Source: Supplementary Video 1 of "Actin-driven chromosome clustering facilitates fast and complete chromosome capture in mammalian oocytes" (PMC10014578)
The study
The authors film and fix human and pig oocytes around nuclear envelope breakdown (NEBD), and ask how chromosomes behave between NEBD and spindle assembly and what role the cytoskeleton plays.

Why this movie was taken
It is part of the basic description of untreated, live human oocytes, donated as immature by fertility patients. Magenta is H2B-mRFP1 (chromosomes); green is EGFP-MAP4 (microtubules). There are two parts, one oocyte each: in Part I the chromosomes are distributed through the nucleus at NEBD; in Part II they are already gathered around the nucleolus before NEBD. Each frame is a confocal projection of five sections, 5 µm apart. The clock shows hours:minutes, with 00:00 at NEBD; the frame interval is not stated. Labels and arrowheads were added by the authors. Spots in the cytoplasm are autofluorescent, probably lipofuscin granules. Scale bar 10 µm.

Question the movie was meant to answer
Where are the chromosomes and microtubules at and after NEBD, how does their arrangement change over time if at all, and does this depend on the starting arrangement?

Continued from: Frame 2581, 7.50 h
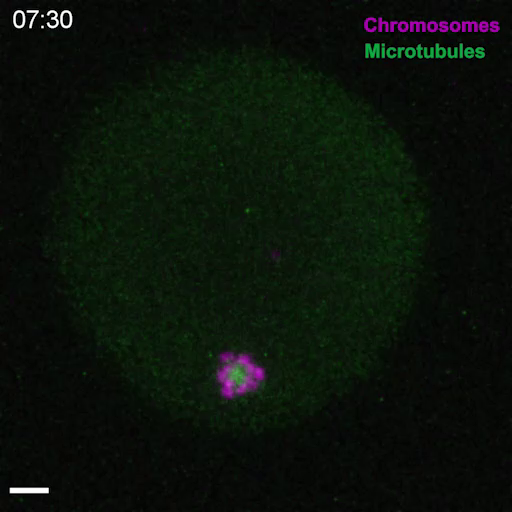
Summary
Each human oocyte gathers its bivalents without a visible spindle, holds them together for hours, then builds microtubules among them. In the first, bivalents spread over 20–25 µm at NEBD converge to about 12 µm by 00:20, mostly within ten minutes. MAP4 then fills the former nuclear space, which shrinks to a haze beside the cluster and is gone by about 01:10. The bivalents loosen and repack; MAP4 creeps up inside them from about 02:30 and is clear at 03:20. By 04:30 it fills the gaps and the bivalents have moved outward. In the second, chromatin already surrounds the nucleolus before NEBD. As the envelope opens and the nucleolar core is lost from view, the set tightens from about 21 µm at −00:10 to 9–10 µm at 00:20. One or a few bivalents come loose at 00:40, touch the group again by 01:00, trail in a chain that almost separates, and are drawn back by about 03:30. Faint MAP4 appears between the lobes by 04:30, is marked as onset at 05:00 and forms a core ringed by bivalents by 07:30. Gathering probably keeps chromosomes within reach of the late, acentrosomal spindle. Actin is a plausible force but unlabelled here; in pig oocytes filmed for the same study, actin cables touch the gathering chromosomes, and one oocyte without microtubules or F-actin still clusters, slowly, as its lamina collapses.

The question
The movie answers the descriptive question clearly for these two oocytes, but only partly for dependence on starting layout. Bivalents are dispersed (Part I, 00:00) or mostly perinucleolar (Part II, −01:10), yet both sets cluster by 00:20. MAP4 then shows no aster or fibres, and spindle onset inside the clusters is marked at 03:20 and 05:00. The starting layout therefore changes how far bivalents travel, but not the order of events. With one oocyte each, the later onset and transient detachment in Part II cannot be attributed to layout. No visible spindle does not mean no microtubules: a human oocyte fixed about 1 h after NEBD in the same study has microtubules wrapped around its cluster, which MAP4 does not resolve here, and bright H2B hides weak MAP4 inside the mass. The gathering force is not identified, and neither spindle becomes visibly bipolar.

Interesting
1. The stray bivalents follow the moving cluster and return before spindle onset (00:40–03:30). This could mean elastic or sticky links, a persistent actin pull, or confinement by fine microtubules. I am moderately confident of the return, less of the cause, because rotation can foreshorten the chain. Full-volume imaging with actin and microtubule probes, acute depolymerization of either, and chromosome-surface (Ki-67) depletion would separate these.

2. The second cluster travels about 12 µm away from the cortex by 00:10, then about 14 µm back by 00:20, more than granule drift explains. Uneven collapse of the nuclear space or actin flow could carry it; the first oocyte's MAP4-rich nuclear space also shrinks lopsidedly onto one side of its cluster (00:20–00:50). The movements are fairly certain, the mechanism a guess. Imaging envelope, actin and chromosomes every minute would test it.

3. MAP4 forms a band with several foci in the first oocyte but one core in the second, with bivalents outside both. Nucleation sites may be scattered or focused, or the view may differ; my confidence is low. Kinetochore and pole markers in 3D, followed to bipolarity in more oocytes, would tell.

